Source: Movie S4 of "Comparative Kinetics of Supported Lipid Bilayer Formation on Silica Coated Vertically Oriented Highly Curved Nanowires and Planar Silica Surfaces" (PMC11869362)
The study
The authors flow lipid vesicles over silica surfaces in a microfluidic channel and use time-resolved fluorescence microscopy to compare supported lipid bilayer (SLB) formation on vertical silica-coated silicon nanowires and on flat glass. The system is cell-free.

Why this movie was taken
It is the planar silica control (data of Fig. 2b) for the matching nanowire movie. A glass surface is filmed by TIRF microscopy, which excites fluorophores close to the glass, during continuous addition of a vesicle suspension. Vesicles are POPC, mean diameter about 118 nm; about 1% of them carry 1% of the fluorescent lipid Cy5-DOPE, and the rest are unlabelled. Grey level is Cy5 fluorescence. Single panel, 256 × 256 pixels, scale bar 10 µm. No clock is printed; the movie is saved at 5 frames per second, and the real frame interval is not stated for this movie. About half of the file's 722 frames are repeats.

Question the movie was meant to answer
How does the fluorescence at the flat silica surface change over time and across the field while vesicles are supplied?

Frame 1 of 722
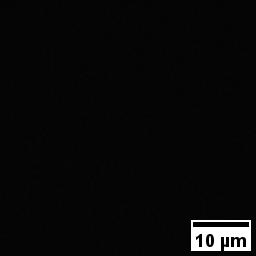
The system is a cell-free membrane assembly: POPC vesicles, about 118 nm across, are carried over hydrophilic silica glass, where they can adsorb and may become a single supported bilayer separated from the glass by a thin water film. In other work on silica, zwitterionic vesicles adhere and flatten. Some rupture alone, but many wait until crowding by neighbours, or contact with the exposed edge of an existing bilayer patch, tips them into opening. Because edges promote further rupture, patches can grow and merge autocatalytically.

Only about 1% of the vesicles carry Cy5-DOPE, so each labelled one is a sparse tracer among roughly a hundred dark ones. An intact labelled vesicle held in the evanescent field should appear as a compact spot; if it ruptures into a continuous fluid bilayer, its Cy5 lipids should spread and dim as they diffuse. The experiment asks when tracers arrive, how long they stay intact, and whether rupture is scattered or sweeps across flat silica as a front, for comparison with curved nanowires.

At this point no labelled vesicle is detectably bound: the field, roughly 45 µm wide, is uniformly dark. The glass is probably still bare or nearly so, although unlabelled vesicles could already be adsorbed unseen.

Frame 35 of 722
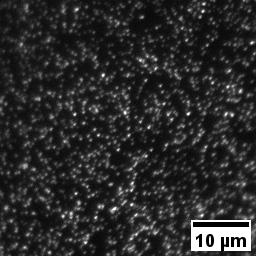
Vesicle adsorption has begun and is rapidly loading the silica. After a lag with no detectable binding through about frame 12, probably the time the suspension needed to reach this site, a few dozen labelled vesicles land by frame 18, hundreds by frame 24 and roughly a thousand by frame 35. Since dark and labelled vesicles should arrive together, this supports bare glass at the start.

Tracers land throughout the field without a sweeping front, as expected for supply from the liquid above. Some recognisable spots and clusters hold position from frame 24 onward, so at least those vesicles are firmly bound, and the compact spots suggest most remain intact. Sparse areas a few micrometres wide persist too, perhaps reflecting uneven adhesion or chance.

If 1% are labelled, this density implies about 50 vesicles per µm², near the crowding limit for intact 118 nm spheres, so crowding-driven rupture may be close. No spreading Cy5 patch is evident yet, though isolated ruptures could be missed.

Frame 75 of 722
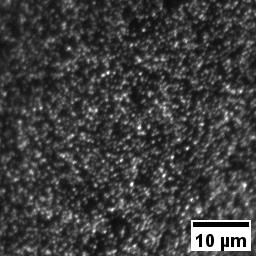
Vesicles are still loading the silica, but net accumulation of signal is slowing. Tracer landings fall only modestly, so crowding is not the whole reason: each tracer also fades where it sits, to about half its brightness within some 30 frames, so part of every gain is lost. New tracers crowd into the gaps most clearly up to about frame 62; by frame 75 their spots overlap into a fine, lower-contrast mottle.

Bound tracers stay put: dozens of abrupt landings occur for every abrupt disappearance. Rupture into connected fluid membrane or detachment should remove a spot suddenly, so gradual fading points mainly to bleaching, though slow leakage of Cy5 lipid is possible. The softer signal between spots may be unresolved neighbours. No front or expanding smooth patch appears, and the small dark areas shrink unevenly.

My earlier inference from compact spots was too strong: one 118 nm vesicle opens into a patch only about 0.24 µm wide, which would also look compact until it joins surrounding bilayer. My coverage estimate is also fragile, since further filling would approach or exceed the packing limit if exactly 1% were labelled.

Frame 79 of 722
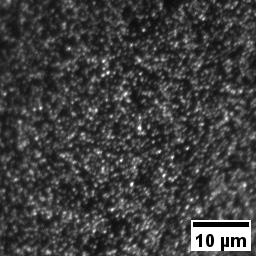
Vesicles are still joining a largely immobile layer, with no visible change in how that layer is organised. A few tracers bind in the middle of the field at frame 76 and are still in place at frame 79. Another appears beside an older bright pair by frame 79, so some adhesion sites remain open. A few neighbouring spots dim, but most bright ones keep their positions. Their Cy5 lipids have therefore not spread into a connected fluid bilayer; these vesicles are probably intact, or are isolated patches too small to resolve.

A broad haze brightens the centre and lower right at frame 76 and is gone by frame 79, while the bound spots beneath it neither move nor brighten. Rupture should not produce a glow that disappears this way and leaves the layer unchanged, and stronger illumination would have brightened the bound tracers in proportion. The haze simply adds to them, so labelled material passing above the glass, or a momentarily deeper reach of the excitation into the suspension, is more likely. The dark gaps largely persist, and no rupture front is visible.

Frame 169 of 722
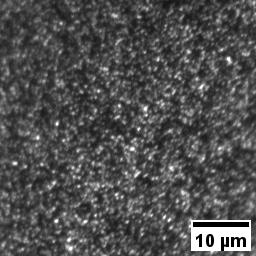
Vesicle binding continues, and because tracers seldom leave, the layer keeps accumulating Cy5 even as individual spots fade. The mean signal rises by about 30% from frame 79 to frame 169, with a pause after about frame 120, while most of the spots that were brightest at frame 79 have dimmed in place. One tracer present by frame 94 holds the same site through frame 169 and another stays from frame 139, so at least part of the layer is firmly anchored.

Abrupt landings outnumber abrupt disappearances by several hundred to one. Desorption, or rupture that emptied a vesicle's lipids into connected bilayer, should end a spot suddenly, so the slow fading is better explained by bleaching, with slow leakage of Cy5 lipid still possible. Vesicles whose dye has already faded could leave unseen. The rising signal between spots, which turns the darkest gaps greyer, then fits dense, unresolved tracers at least as well as dye released into bilayer. No smooth domain or advancing front appears, so a fluid bilayer is not yet evident.

A soft patch in the lower right persists to about frame 124 and later fades. It was already present before the haze of frame 76, so it belongs to the layer or its imaging there, not to that passing glow.

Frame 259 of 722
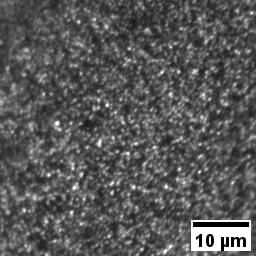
Vesicles keep binding at the silica, and gain of Cy5 from new tracers is now closer to balanced by loss of dye from old ones. The mottle brightens until about frames 199-214, then dims slightly by frame 259, even though vesicles are still supplied. A tracer that lands near the centre by frame 199 is weaker at frame 214 and nearly lost in the background by frame 229; another, below it by frame 244, is already dimmer at frame 259. Both stay in place.

This is the general pattern: tracers appear abruptly but almost never vanish abruptly, and on average lose half their brightness in about 30 frames without a growing halo. Lipids freed into a connected fluid bilayer should leave the spot almost at once, so bleaching, or dye leaking slowly from an intact vesicle or isolated patch, fits better than rupture. The near-balance therefore concerns dye, not necessarily vesicles coming and going. A site left of centre is bright throughout from before frame 169 to frame 259, so one vesicle or particle has stayed there, probably joined by a second arrival near frame 240. The persistent grain and lack of a front or smooth domain still argue against a field-wide fluid bilayer carrying most of the dye.

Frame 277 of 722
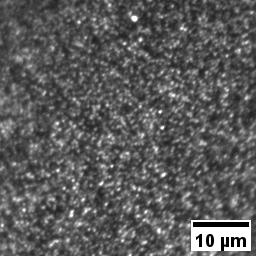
Vesicles are still binding to an already crowded layer, while older tracers lose signal, so new dye roughly replaces fading dye with little net change. An unusually bright particle lands near the upper edge by frame 271 and stays compact and fixed through frame 277. It is probably an oversized labelled vesicle or a small aggregate, and its Cy5-DOPE has not spread into any surrounding bilayer. Two more tracers bind near the centre, by frames 271 and 274, and also hold position, so the silica or the layer covering it still captures vesicles.

In the lower half, a second tracer brightens beside an existing one by frame 265; both weaken in place by frame 277. The long-lived site left of centre also fades, beginning around frame 268. None leaves a visible expanding halo. Lipid spreading could be too fast to catch, but it would still remove a spot suddenly, whereas these fade over many frames. Bleaching or slow leakage is therefore more likely than rupture into connected membrane. The grain persists without a front, so any conversion to bilayer is still local or hidden.

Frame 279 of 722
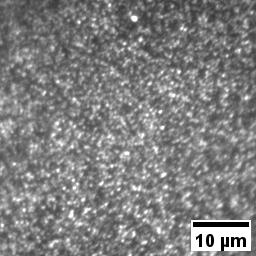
The adsorbed layer keeps its organisation while a broad glow appears over it. The gaps turn greyer across most of the field, more in the centre and lower half than along the upper part, yet the same spots and clusters remain in place. Rupture could brighten Cy5 in TIRF by bringing lipids closer to the glass, but a sudden, widespread conversion should also erase much of this grain. Stronger illumination should brighten the bound tracers as much as the gaps, and defocus should blur them; neither happens, because the mean signal rises by about 45% while the contrast of the grain in absolute terms is unchanged. As with the haze at frame 76, added light from labelled material in the liquid, or a deeper reach of the excitation, is more likely.

Local binding continues beneath it. A compact tracer appears in the lower right where none stood out at frame 277. The two recent arrivals near the centre stand out less against the haze but stay in place, and one image is too little to show that they have lost dye. The large particle near the upper edge stays compact, so its dye has not visibly spread into connected bilayer.

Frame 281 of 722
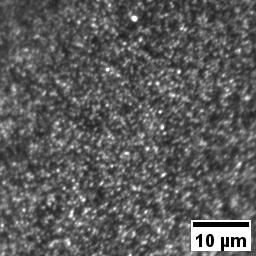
The adsorbed layer has not undergone a mass conversion: the broad glow is already gone, and the gaps are dark again over the same grain of spots and clusters. Cy5 lipids released by widespread rupture would not vanish this quickly and leave that grain in place. The gaps darken more obviously than several bright tracers, so the glow looks like added haze, probably from labelled material in the liquid or a brief deeper reach of the excitation.

Vesicle capture continues beneath it. One compact tracer appears above the centre of the field and another just below the centre, both where nothing distinct stood at frame 279, so some sites on the silica or its covering layer remain open. The large particle near the upper edge and a smaller tracer near the centre stay fixed, so their dye is still held locally. No halo or front appears; isolated ruptures could still be hidden in the grain.

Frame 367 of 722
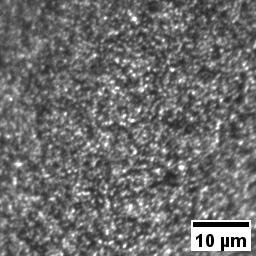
New tracers have replaced much of the visible pattern, and the layer has gained Cy5 overall: the mean signal rises by about 20% while the layer stays granular. Labelled vesicles therefore reach the silica, or the layer covering it, faster than Cy5 signal is lost. The older tracers mostly fade where they sit and almost none vanish abruptly, so the changing pattern reflects fresh binding over bleaching vesicles more than vesicles leaving.

The large particle near the upper edge holds its site throughout but has lost about a third of its signal by frame 367 without a visible halo, which fits bleaching or slow loss of dye better than wholesale fusion with fluid bilayer. In the lower half, a cluster about 2 µm wide gathers by frame 324, peaks near frame 338 and then fades in place, perhaps tracers or an aggregate caught together.

Nearby, a similarly sized dark area emerges by frame 324 and persists, with a tracer bright at its border by frame 367. It could be a bilayer patch that has diluted its dye and resists new vesicles, but desorption or a run of unlabelled vesicles would look the same. It does not clearly expand, so it gives no evidence of a rupture front.

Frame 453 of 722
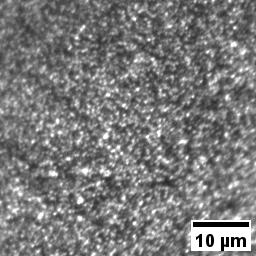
The layer keeps collecting tracers and gaining Cy5, and a long-standing dark area is now being occupied. The dark patch in the lower half narrows after frame 381 and is a thin slit from about frame 410 to frame 453, while gaps toward the right margin also grow greyer. Vesicles probably land on its rim, since a compact spot stands within it by about frame 391, or Cy5 lipids enter from adjoining membrane. Either way, my suggestion at frame 367 of a bilayer patch that resists new vesicles is weakened; an under-covered area filling late fits at least as well.

Bulky tracers still arrive: a bright particle lower left of centre appears by frame 439 and stays compact through frame 453. A soft patch about 3 µm wide stands out above the centre by about frame 403, is strongest near frame 411 and has weakened only slightly by frame 453. It could be dye released into a confined patch, but it does not visibly widen, and such persistence fits a cluster of vesicles at least as well. The grain persists, with no front.

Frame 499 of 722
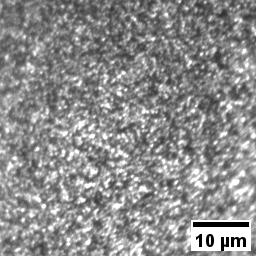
Tracer arrival is increasingly outpacing signal loss, so the layer is gaining Cy5 faster than before. About a fifth more tracers land per unit time than in the preceding interval, while almost none vanish abruptly, and the mean signal climbs by about 16%. From about frame 455 the lower half and the side toward the lower right brighten and grow coarser, most obviously after frame 476, while the upper part changes less. Unlike the earlier brief glows, this lasts to frame 499 and comes with new compact spots, so it includes real binding. Uneven supply or excitation could explain why it is lopsided.

The dark slit in the lower half is still present at frame 468 but is broken up by bright spots by frame 476, which fits vesicles landing in an under-covered area. A group of tracers just below the centre stands out from frame 476 to 491, then softens; another bright spot lower down holds its site through frame 499.

Rupture could also raise the signal by bringing lipids closer to the glass, but Cy5 mixed into one fluid bilayer should smooth the grain. Extra vesicles lodging in gaps or on top of the layer fit better.

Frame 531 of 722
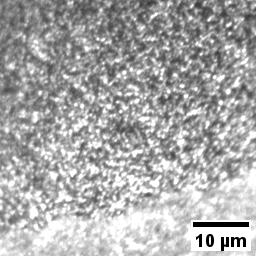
A rupture front now appears to have reached this part of the silica, converting adsorbed vesicles into continuous bilayer. Through frame 526 the vesicle layer keeps its grain and goes on brightening, mostly in the lower half. By frame 531 a bright domain with a sharp, slanted edge fills the lower margin, reaching roughly 5 µm into the field at the lower left and 15 µm at the right. It probably nucleated outside the field and spread in.

Unlike the earlier glows, this domain has lost most of its spots, as expected once Cy5-DOPE mixes through fluid membrane. The vesicles ahead stay granular, so exposed bilayer edges are probably triggering rupture of crowded neighbours. Flattening brings dye closer to the glass and dilution may relieve self-quenching, either of which could raise the signal.

My expectation that rupture would mainly dim the dye missed this regional gain. The patchiness left inside may be vesicles still unruptured. Continued advance would rule out passing labelled material.

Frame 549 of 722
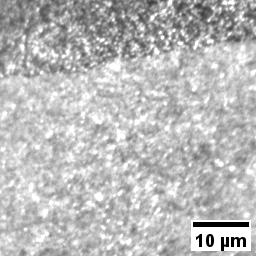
The rupture front is sweeping across the silica, turning the adsorbed vesicle layer into membrane that probably forms one continuous bilayer. It advances about 26 µm between frames 531 and 549, and the vesicle layer survives only in the upper part of the field. This sustained, directional advance rules out passing labelled material.

Vesicles ahead of the edge stay granular, while those it reaches lose their contrast within about three frames. That fits an autocatalytic process in which exposed bilayer edges open crowded neighbours. The edge slows smoothly, from about 2 µm per frame at frames 531-535 to about 1 µm per frame by frame 549, if images were taken at a constant interval. Vesicles may be less densely packed where it is heading, or the growing bilayer may be short of lipid or under tension; the movie does not separate these. Old dark gaps are overrun too, so membrane probably spreads into them.

Membrane is brightest just after it forms, about a fifth brighter than the layer it replaced, and then greys behind the moving edge, consistent with Cy5-DOPE bleaching and diffusing. Its remaining mottle largely rearranges between images, whereas the vesicle layer kept its pattern, so my suggestion of trapped, unruptured vesicles cannot explain most of it; mobile dye or newly arriving vesicles fit better.

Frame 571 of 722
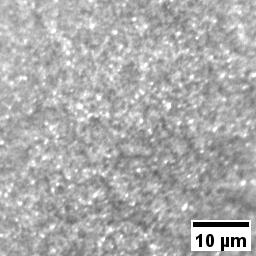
The rupture front has finished crossing this part of the silica, so what was a vesicle layer is now probably one continuous supported bilayer. The last vesicles survive longest at the upper left, where a wedge remains at frame 560, a trace at frame 564 and nothing by frame 567. The front keeps its slanted edge and direction and slows further, to about 0.8 µm per frame, but never stalls, as expected if exposed bilayer edge keeps opening crowded neighbours until none are left.

The new membrane then greys, more toward the lower right, fitting continued bleaching or dye mixing.

The layer's grain kept about 95% of its pattern from one image to the next; the membrane's mottle keeps only about a fifth, so most of its dye is no longer held at fixed sites. The mottle is about a tenth of the local signal, the size expected from chance fluctuations among roughly a hundred mobile dyes per resolvable spot. That is more than the stated labelling predicts for full mixing, about 10-20, so labelled material may be over-represented here. The brightest compact spots are more likely labelled vesicles near or on the membrane, though small mobile clusters of Cy5 lipid could look similar; a few seem to recur at one site from frame 564 to 571. Fluidity remains inferred, since lipid diffusion is not measured here.

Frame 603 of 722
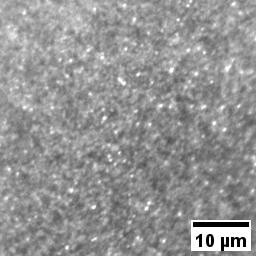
The new membrane is losing Cy5 signal faster than it regains it, as expected once supported bilayer covers the glass and offers few sites that hold vesicles. Lasting tracer landings drop to roughly a tenth of their rate on the vesicle layer, and sudden departures now nearly match them. The background greys steadily from frame 571 to 603, and no old vesicle layer or dark gap returns. The upper left, converted last, stays brightest, but not merely because it has bleached for less time: thirty frames after its own conversion the lower right has lost about a fifth of its signal and the upper left about a tenth. Stronger excitation, and so faster bleaching, toward the lower right would explain this.

Against the dimmer background, compact tracers stand out as two populations. Most change position or vanish between frames, but a tight group just below and left of the centre keeps its arrangement from frame 592 to 603, and a pair to its right holds from frame 576 to 582, then is gone by frame 587. These are probably intact vesicles caught at defects or weakly held on the bilayer; small trapped aggregates are also possible. The brightest spots match freshly landed vesicles in brightness, which supports reading them as vesicles rather than chance dye fluctuations. The finer grain keeps reshuffling, consistent with mobile lipids but not proof.

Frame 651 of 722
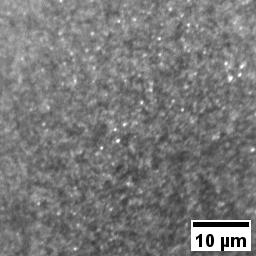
The membrane keeps losing Cy5 with no sign of a new layer building up, as expected if supported bilayer covers the silica and gives arriving vesicles little bare glass to hold. The background dims gradually from frame 603 to 651, mainly by bleaching I suspect, while the upper left, converted last, stays brightest. Compared at equal age, about 45 frames after conversion, the lower right has lost more than a quarter of its signal and the upper left only about 15%, so a later start cannot explain the gradient. Before the front, the lower half and lower right were the brighter side, which fits stronger excitation there: it would make that side brighter at first and bleach it faster.

Compact tracers also become sparser by frame 651, and most do not stay in place. The tight group just below and left of the centre thins at frame 611, leaves one faint spot at frame 619 and is gone by frame 627, so those vesicles or aggregates were only temporarily held, or bleached. A new group near the upper right partly keeps its sites from frame 643 to 651, suggesting occasional capture at defects. Nothing shows an expanding halo, so fusion of these late tracers with the bilayer remains unseen.

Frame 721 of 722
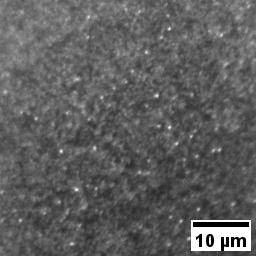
The supported bilayer, now probably covering this whole field, stays in its end state, slowly losing Cy5 while capturing few vesicles for long. The background dims gently through frame 721, and no vesicle layer, dark gap or second front appears. Bleaching with little replacement still fits best.

Compact tracers keep appearing, but roughly four in five are no longer at their site a few images later, so most are probably vesicles touching the membrane briefly, or clusters of dye carried within it. Two members of the upper-right group last to frame 663, then the group breaks up by frame 674. Tracers go on thinning through frame 721, and lasting landings fall to about half their rate in the previous interval, with equally many departures.

The upper left remains brightest. Free lipid mixing should eventually flatten such a gradient, so uneven bleaching across the field is probably renewing it faster than diffusion over tens of micrometres can erase it. Overall, flat silica showed a lag, fast loading, long accumulation of fading tracers, then conversion by a front entering from outside the field.

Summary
Labelled POPC vesicles reveal a membrane that assembles in stages on flat silica. Times are frame numbers, because the real interval is not stated. After a lag with no detectable binding through about frame 12, vesicles adsorb across the field, giving roughly a thousand tracers by frame 35. Net gain then slows, and until about frame 526 the layer stays granular and immobile. Tracers keep landing abruptly but almost never vanish abruptly; each fades in place to about half in some 30 frames. That is mainly bleaching, probably, not rupture into connected membrane. Binding and signal both rise further from about frame 455.

By frame 531 a bright domain with a sharp edge has entered from the lower margin. It crosses the whole field by frame 567, slowing from about 2 to 0.8 µm per frame and erasing the static grain. This is probably autocatalytic rupture: exposed bilayer edges open crowded neighbouring vesicles, as described for POPC on silica (PMC2680641), and tracer studies on glass also report wave-like conversion (PMC8280725). Cy5 then declines through frame 721, probably by bleaching with little replacement, while lasting tracer landings fall to a tenth of their earlier rate or less. Continuity and fluidity are inferred here, but a bleached spot refills in the companion recovery movie listed for the same figure.

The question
Fluorescence starts near zero, rises quickly and fairly evenly as vesicles adsorb (frames 12-75), then climbs slowly and unevenly in a granular layer (frames 79-526), with brief broad glows at frames 76 and 279 that add light without changing the layer. It then steps up by about a fifth as a front moves from the lower margin to the upper left (frames 529-567), and finally falls across the field, staying brightest at the upper left (frames 571-721), where loss is slower even at equal time since conversion. The movie answers this clearly for the order and spatial pattern, with frames 531-564 the strongest evidence. It answers only partly for kinetics: the real interval is unknown, so no physical rates follow. It also cannot exclude slow dye leakage, isolated ruptured patches or loss of unlabelled and bleached vesicles within the granular layer.

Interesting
1. The vesicle layer persists for hundreds of frames, yet the front that converts it comes from outside the field. Lasting patch nucleation was rare in this run, but not on flat silica generally: in the companion planar movie (S8) several patches open within a similar field. I am fairly sure of the front, unsure of its origin. Wider imaging, or scratches made as deliberate nucleation sites, would test this.

2. Cy5 brightens abruptly at the front, although a comparable tracer study on glass reports dimming (PMC8280725). Flattening may bring dye nearer the glass; relief of quenching could contribute. With only unlabelled vesicles supplied (S8), conversion gives only a slight rise. On the nanowires (S3) a front also sweeps in, but signal rises more than twofold, perhaps because optics differ there. The gain is clear, its cause uncertain. Varying TIRF depth and dye fraction, with lifetime imaging, would separate these.

3. Thousands of tracers land before conversion with almost no abrupt losses. If exactly 1% of vesicles were labelled, that would mean far more vesicles than one layer can hold, so labelled vesicles may be over-represented, vesicles may pile up, or bleached ones may leave unseen. I am confident of the mismatch, not of its cause. Two-colour labelling at known ratios, with mass sensing, would resolve it.

